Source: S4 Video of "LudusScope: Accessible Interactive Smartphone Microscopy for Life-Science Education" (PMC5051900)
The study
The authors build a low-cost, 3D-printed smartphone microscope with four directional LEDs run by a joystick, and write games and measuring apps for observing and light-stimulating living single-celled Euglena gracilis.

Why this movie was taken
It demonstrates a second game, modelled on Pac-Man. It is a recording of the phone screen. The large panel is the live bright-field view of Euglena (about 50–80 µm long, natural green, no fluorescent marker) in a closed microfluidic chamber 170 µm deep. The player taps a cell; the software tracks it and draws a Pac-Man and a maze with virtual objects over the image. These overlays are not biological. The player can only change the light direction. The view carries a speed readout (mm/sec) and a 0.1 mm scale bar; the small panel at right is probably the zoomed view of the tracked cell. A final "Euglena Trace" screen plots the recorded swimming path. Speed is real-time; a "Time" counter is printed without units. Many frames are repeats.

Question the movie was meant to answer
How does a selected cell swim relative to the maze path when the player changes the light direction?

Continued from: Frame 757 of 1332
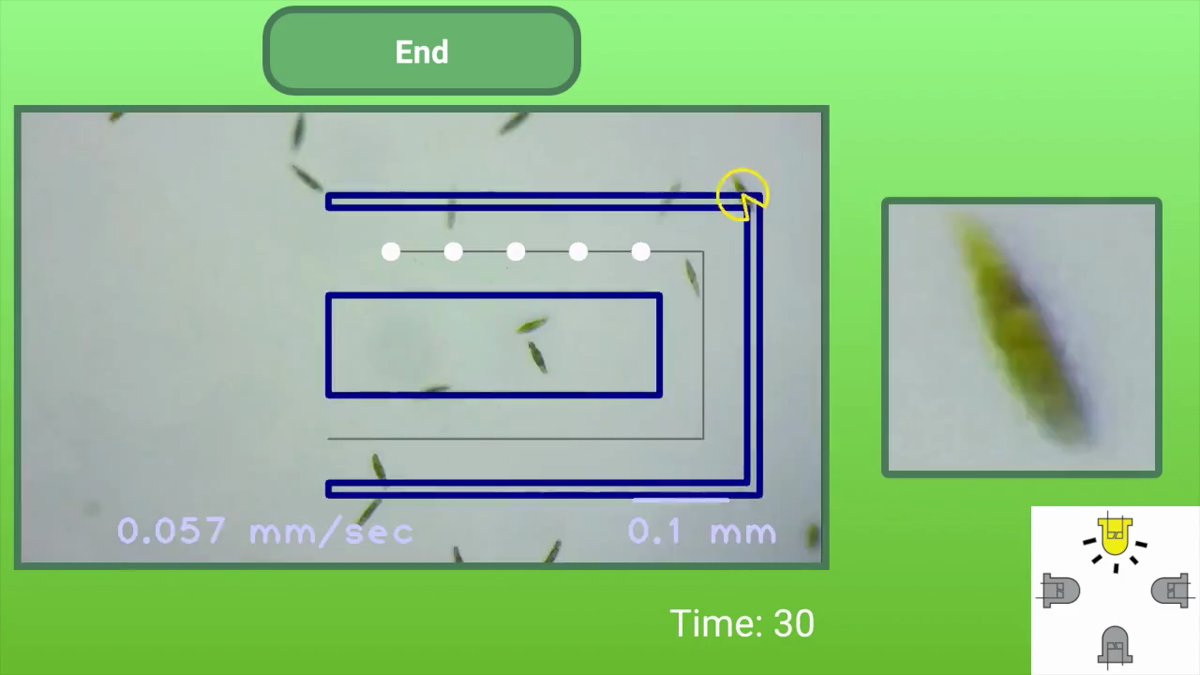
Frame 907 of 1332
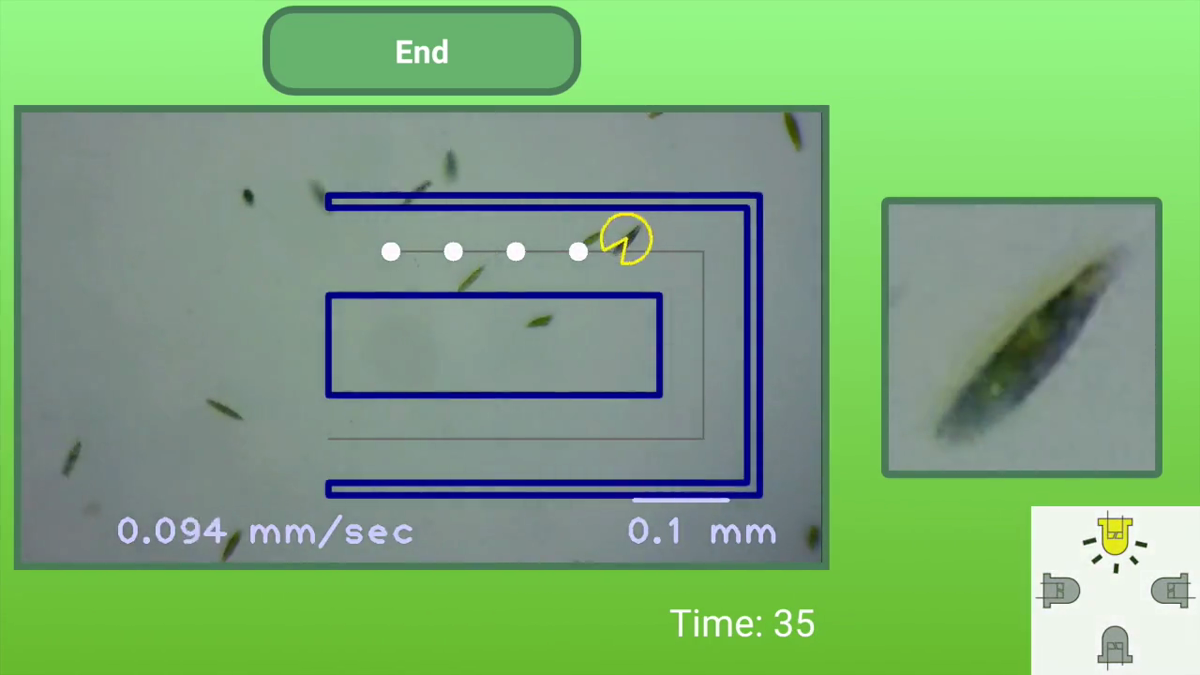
The tracked cell repeatedly stalls, reverses and runs again, while its neighbours do not turn away from the right LED. As that LED comes on, the cell breaks off a run of about 0.12 mm/sec, its profile shortens, and it swings round and swims obliquely away from the new lamp at nearly 0.1. Within a second it flips and swims back toward the lamp more slowly, then appears end-on. It reverses again and runs directly away, blunt end leading, having slowed on the readout to about 0.02 and then 0.01 mm/sec. As the top LED returns, it swings twice more, slows to 0.025 and runs obliquely away at 0.094.

These reversals fit photophobic turns, in which an altered flagellar beat swings the cell round before it swims on, and resemble the run-and-tumble response known under strong blue light (PMC5325543). Two of its three runs under the right LED lead away from that lamp, which is too few to show steering. Helical pitching or a tracker swap with nearby cells remains possible, and the flickering brightness obscures when the light really changed.

The swimmer that crossed the maze and at least two others hold nearly straight courses obliquely toward the right lamp for several seconds, arguing against a uniform, rapid avoidance response. The attached cell still stays put.

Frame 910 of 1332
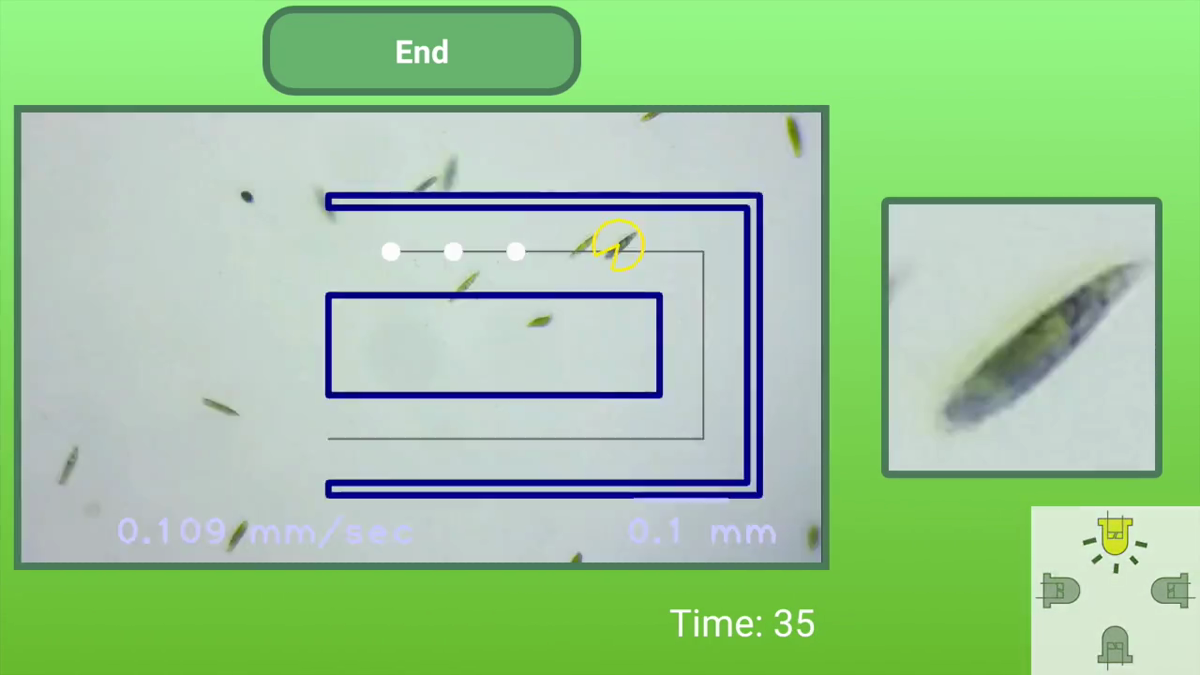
The tracked cell keeps cruising obliquely away from the top LED, blunt end leading. It advances about 10 µm without changing heading, and the readout rises from 0.094 to 0.109 mm/sec, so the flagellum is probably pulling steadily again after the earlier pause.

The field brightens sharply, but no cell visibly stops or swings round. If this is a real jump in light, it has not yet triggered a photophobic turn. The interval is too short to rule out a delayed one, and a camera exposure change could also explain the brightening.

The population leans away from the lamp without agreeing on a heading. The swimmer beside the tracked cell, one near the inner box, one at the lower left and others near the lamp side move away, but at least three advance toward it, including one just entering from the opposite edge. None bends its course here, so these headings alone do not show steering. The anchored cell stays put.

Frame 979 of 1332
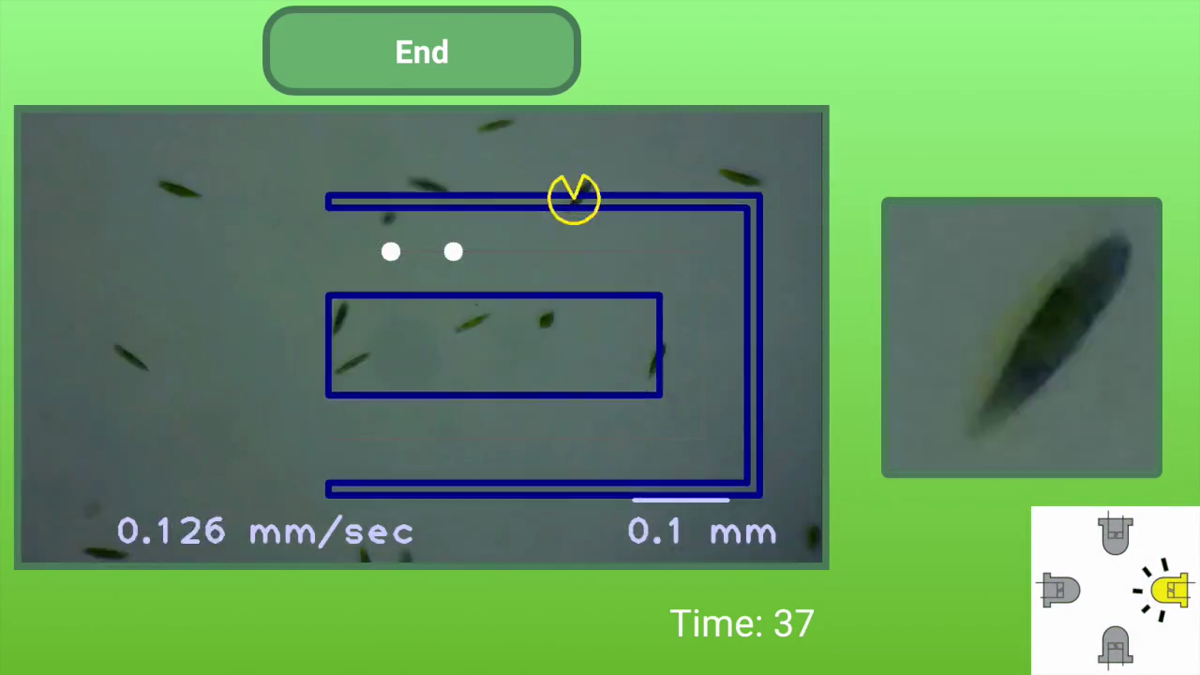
The tracked cell reverses course soon after the right LED replaces the top one, but does not turn away from the new lamp. It stops advancing as its profile shortens and blurs, and the readout falls from 0.135 to 0.035 mm/sec. It then swims back across the light and leans slightly toward the lamp at 0.126. The blunter end appears to lead again, so the body turned round rather than swimming backward. This fits a photophobic turn, in which altered flagellar beating reorients the cell without aiming it; the field dimmed near the switch, although helical pitching remains possible.

Other cells give the best evidence yet for negative phototaxis. One near the right lamp curves from a crosswise course to one away from it, and another bends from oblique to more directly away. One initially end-on cell comes into profile heading away. At least two still swim obliquely toward the lamp, so responses vary. The anchored cell only pivots. The final darkening follows these turns and cannot explain them.

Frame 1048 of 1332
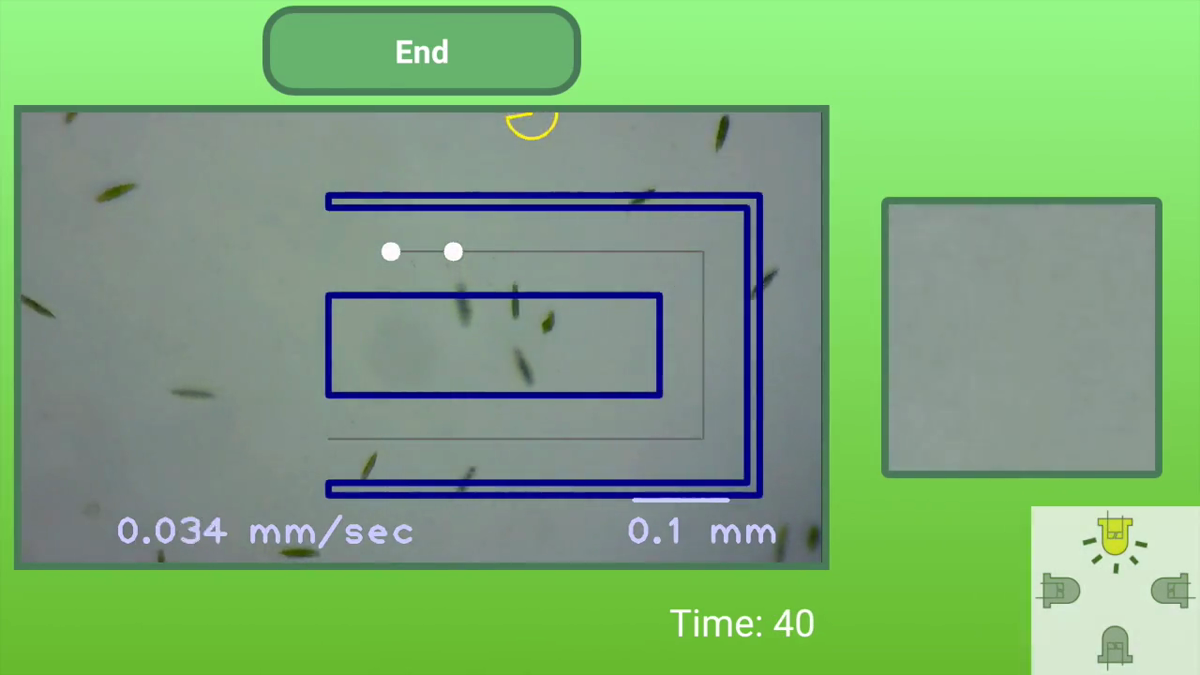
The tracked cell now turns off its lean toward the right LED, but by swinging back and forth rather than in a smooth arc. Its profile shortens and swings away from the lamp, then crosswise, then away again, with the blunt end leading and the tapered tail trailing as it leaves at about 0.1 mm/sec. Gradual negative phototaxis could give this net turn; the swings suggest helical swimming is superimposed. Its exit empties the zoomed view, so the later fall to 0.034 mm/sec is not a slowing cell.

Other cells still differ. One left of the inner box bends from oblique to almost directly away from the lamp, and a blurred swimmer veers from obliquely toward it to nearly crosswise, both fitting phototactic correction. Yet a cell along the lower edge swims straight toward the lamp, steadily at roughly 0.08–0.09 mm/sec, arguing again against uniform avoidance. The anchored cell only pivots. The top LED appears too late to judge any response.

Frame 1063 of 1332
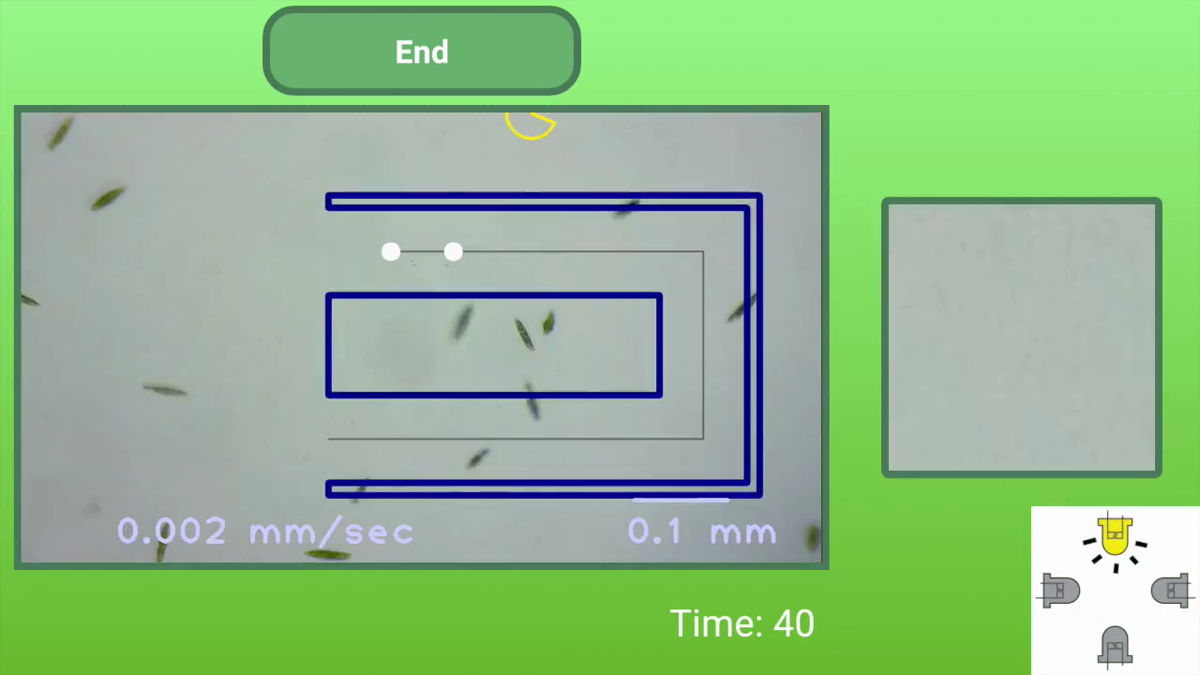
The population keeps swimming under the top LED, with no shared turn yet. Two neighbours near the inner box glide away from the lamp, one advancing roughly 35 µm, and several others head obliquely away. At least three go toward it: one leaves past the lamp-side edge, one climbs from the lower maze wall and one enters from the opposite edge. The lower-edge swimmer simply carries on, now crosswise to the light. Most cells keep their earlier headings, so even the majority moving away does not show steering; too few body rolls have probably passed.

The blurred cell in the inner box swings its axis through several tens of degrees while advancing little, and the sharper cell beside it tilts off the light axis as it swims. Both fit helical wobble at least as well as phototaxis.

The field dims and rebrightens without any general stop or turn, which argues against a strong, immediate photophobic response, or means that exposure alone changed. No cell is tracked, so 0.002 mm/sec describes no swimmer.

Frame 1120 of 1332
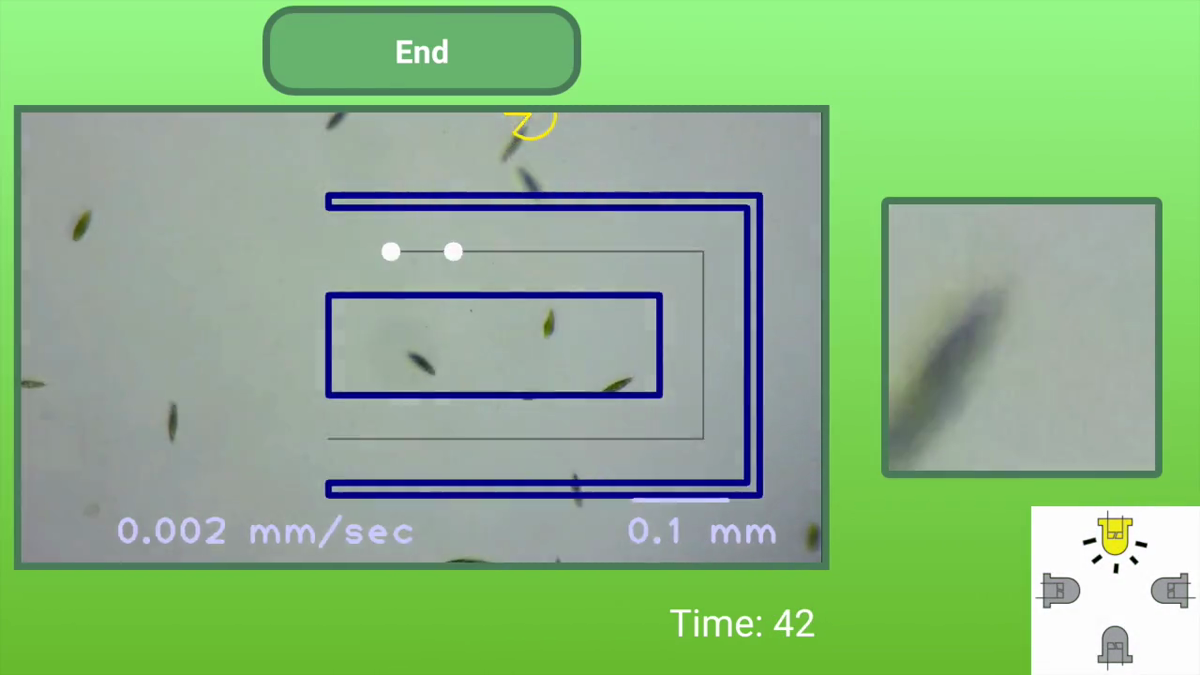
Some cells now turn away from the top LED, which has been shown lit for nearly 3 s, only about two or three body rolls at the roughly 1 Hz known for *Euglena* (PMC11588070), but others ignore it. A cell climbing toward the lamp below the inner box swings crosswise, then heads obliquely away; one near the upper left bends slowly from an oblique to a nearly direct course away. Both fit negative phototaxis. Against a uniform response, another swims straight toward the lamp for about 120 µm, a crosswise swimmer holds its line, and a blurred cell by the upper maze wall veers toward the lamp.

The blurred cell in the inner box pauses end-on, then reappears in sharper focus moving obliquely away, its sideways motion reversed. A photophobic turn or helical pitching could do this; the field had dimmed, but most cells swam on.

A cell from the lamp side passes beneath the stalled marker, swinging from crosswise to obliquely away, so 0.002 mm/sec is not its speed. The attached cell only pivots.

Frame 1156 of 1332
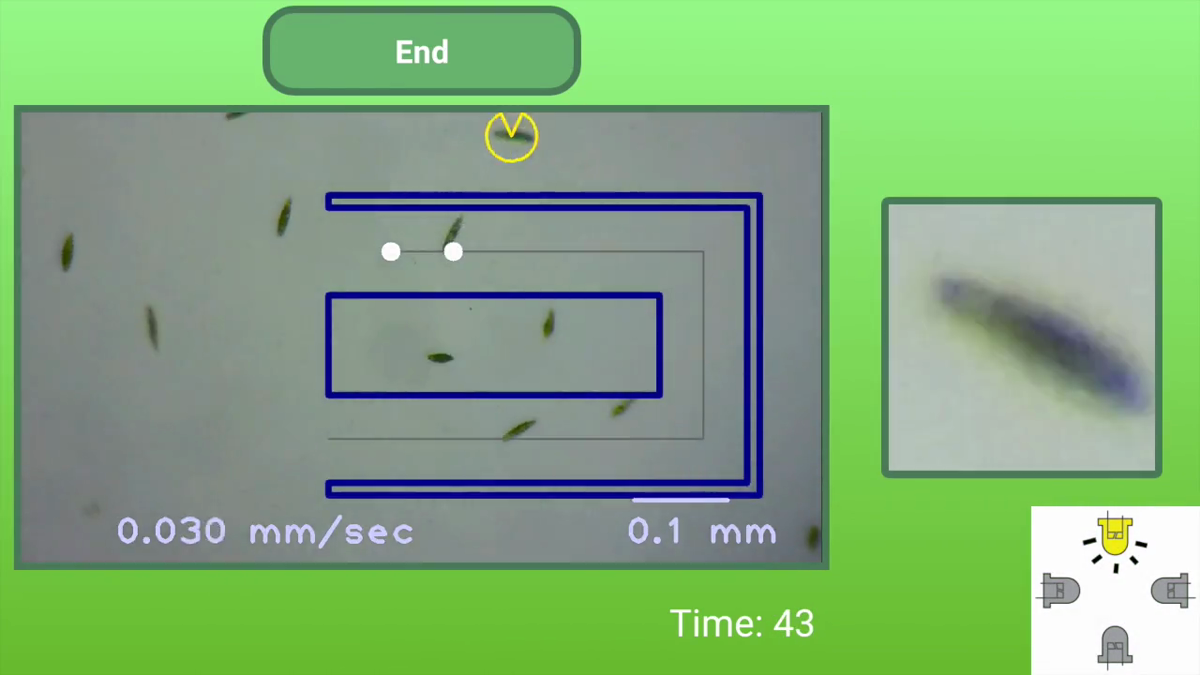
The light response remains split while the top LED stays shown lit, but one cell that had been heading toward the lamp now turns off that course. This is the blurred cell by the upper maze wall, which the tracker takes over from the lamp-side cell as the two cross, so the rise to 0.069 mm/sec mixes two swimmers. It climbs slowly toward the lamp, its axis rocking to either side of the light, then nearly stalls and swings almost crosswise at 0.030. That fits a photophobic or phototactic turn, though the rocking and blur also suit wide helical wobble. The field brightens for an instant around the swing, but the cell had already slowed, so the flash does not explain the stall.

A swimmer near the maze's open end bends smoothly from oblique to almost directly away, the better case for negative phototaxis. The former tracked cell also heads obliquely away, covering about 0.1 mm. Yet a cell left of the maze covers a similar distance toward the lamp without turning.

The inner-box swimmer moves crosswise, then doubles back. The attached cell stays put, as does one at the lower right edge, possibly also attached.

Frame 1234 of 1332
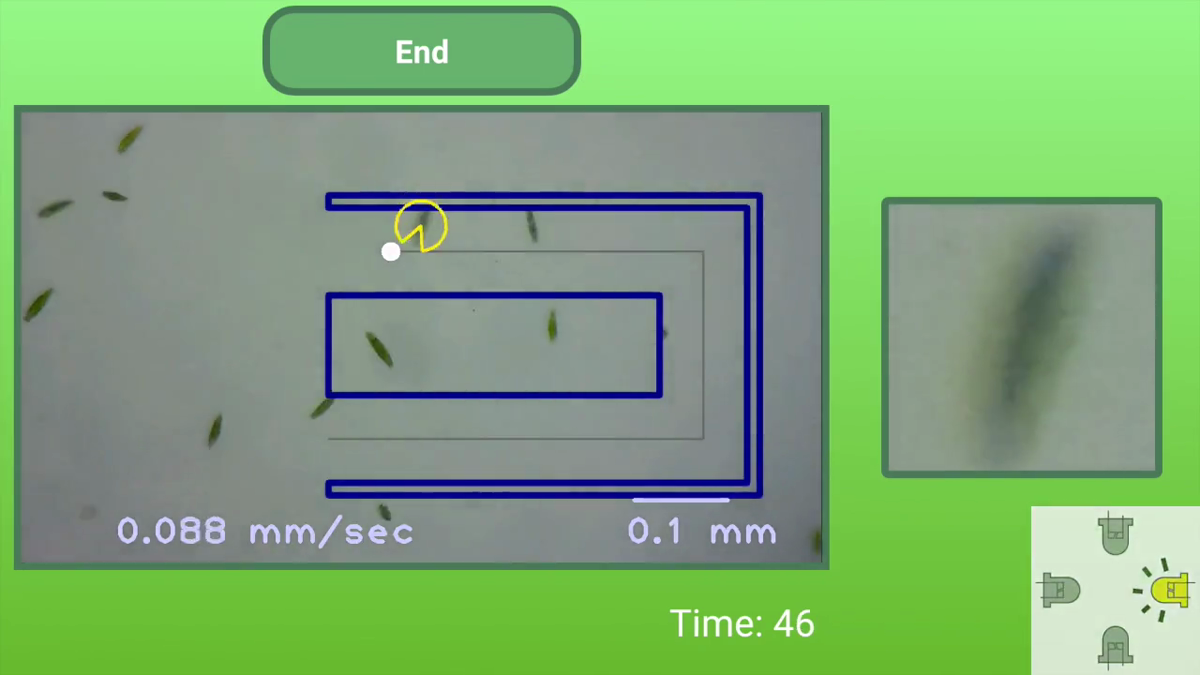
The switch from the top to the right LED splits the population again. The tracked cell recovers from its near stall and swims obliquely away from the top LED, the readout rising from 0.030 to about 0.08 mm/sec. Once the right LED is lit, it swings from a course mostly away from that lamp to one almost across it, still advancing. This could be a late correction to the top light or helical wobble, but is not avoidance of the new lamp.

The cell left of the maze, which had been climbing toward the top LED, slows and turns crosswise, now away from the right one. That fits negative phototaxis, though a swimmer passes close by. The inner-box swimmer stops advancing and rocks widely, fitting a photophobic turn, but another cell crosses it just then, so contact is possible.

Others hold steady courses, and one entering from the top leans slightly *toward* the right lamp. The inner-wall and lower-right cells stay put, supporting attachment.

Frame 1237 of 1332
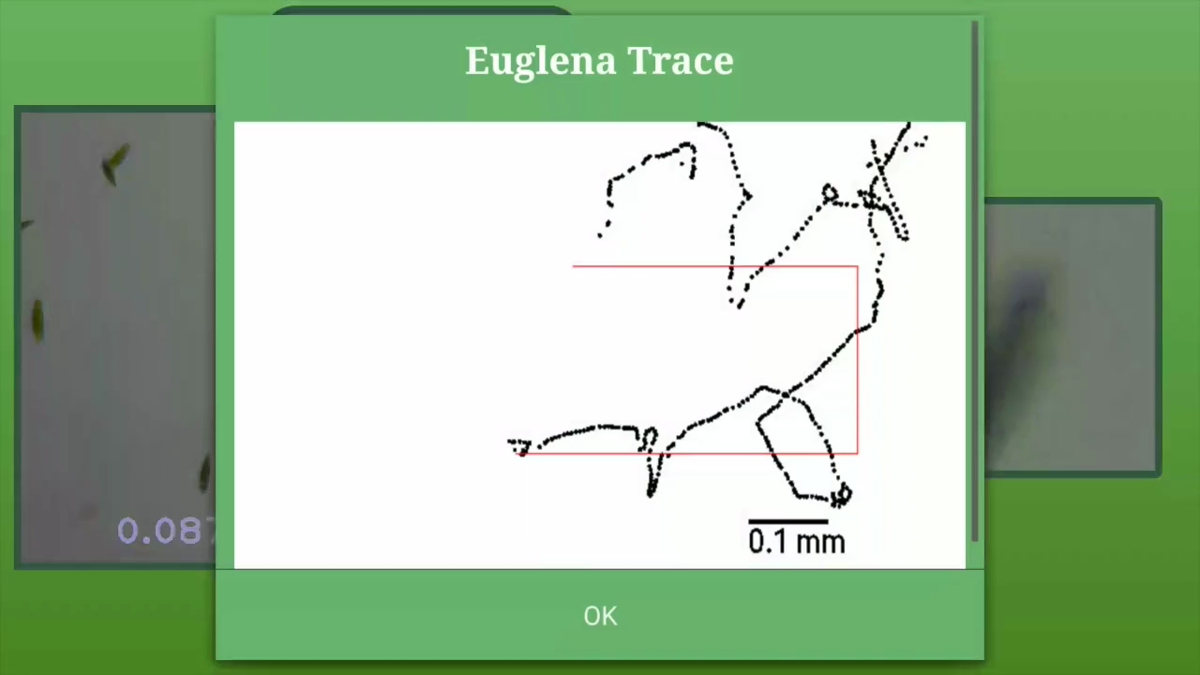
The trace sums up the run: the tracked swimming alternates nearly straight stretches with compact knots and sharp corners, and follows the maze only loosely. The lower stretch, running away from the left LED, stays mostly near the path, but the small broken cluster at its start belongs to the cell first selected, before the tracker passed to its neighbour. It ends in a spur where the cell swam toward the lower wall and turned back, then leads to a large self-crossing loop. The loop's first side bends in distinct kinks away from the top LED, the part that best fits phototactic steering. Its tight knot matches the near-stall at 0.004 mm/sec, where a photophobic turn probably swung the cell round while it barely advanced. The next legs are straight and meet at a sharp corner, as expected if the flagellum switches briefly to a turning beat instead of steering continuously.

The return is not one cell steered home. The track leaves the field, scatters and restarts after a gap, matching the tracker's handovers, and strays up to about 0.18 mm from the upper arm. The overall U-shape therefore combines several swimmers. Phototaxis probably biases their courses, but spontaneous turns and helical swimming keep control imprecise.

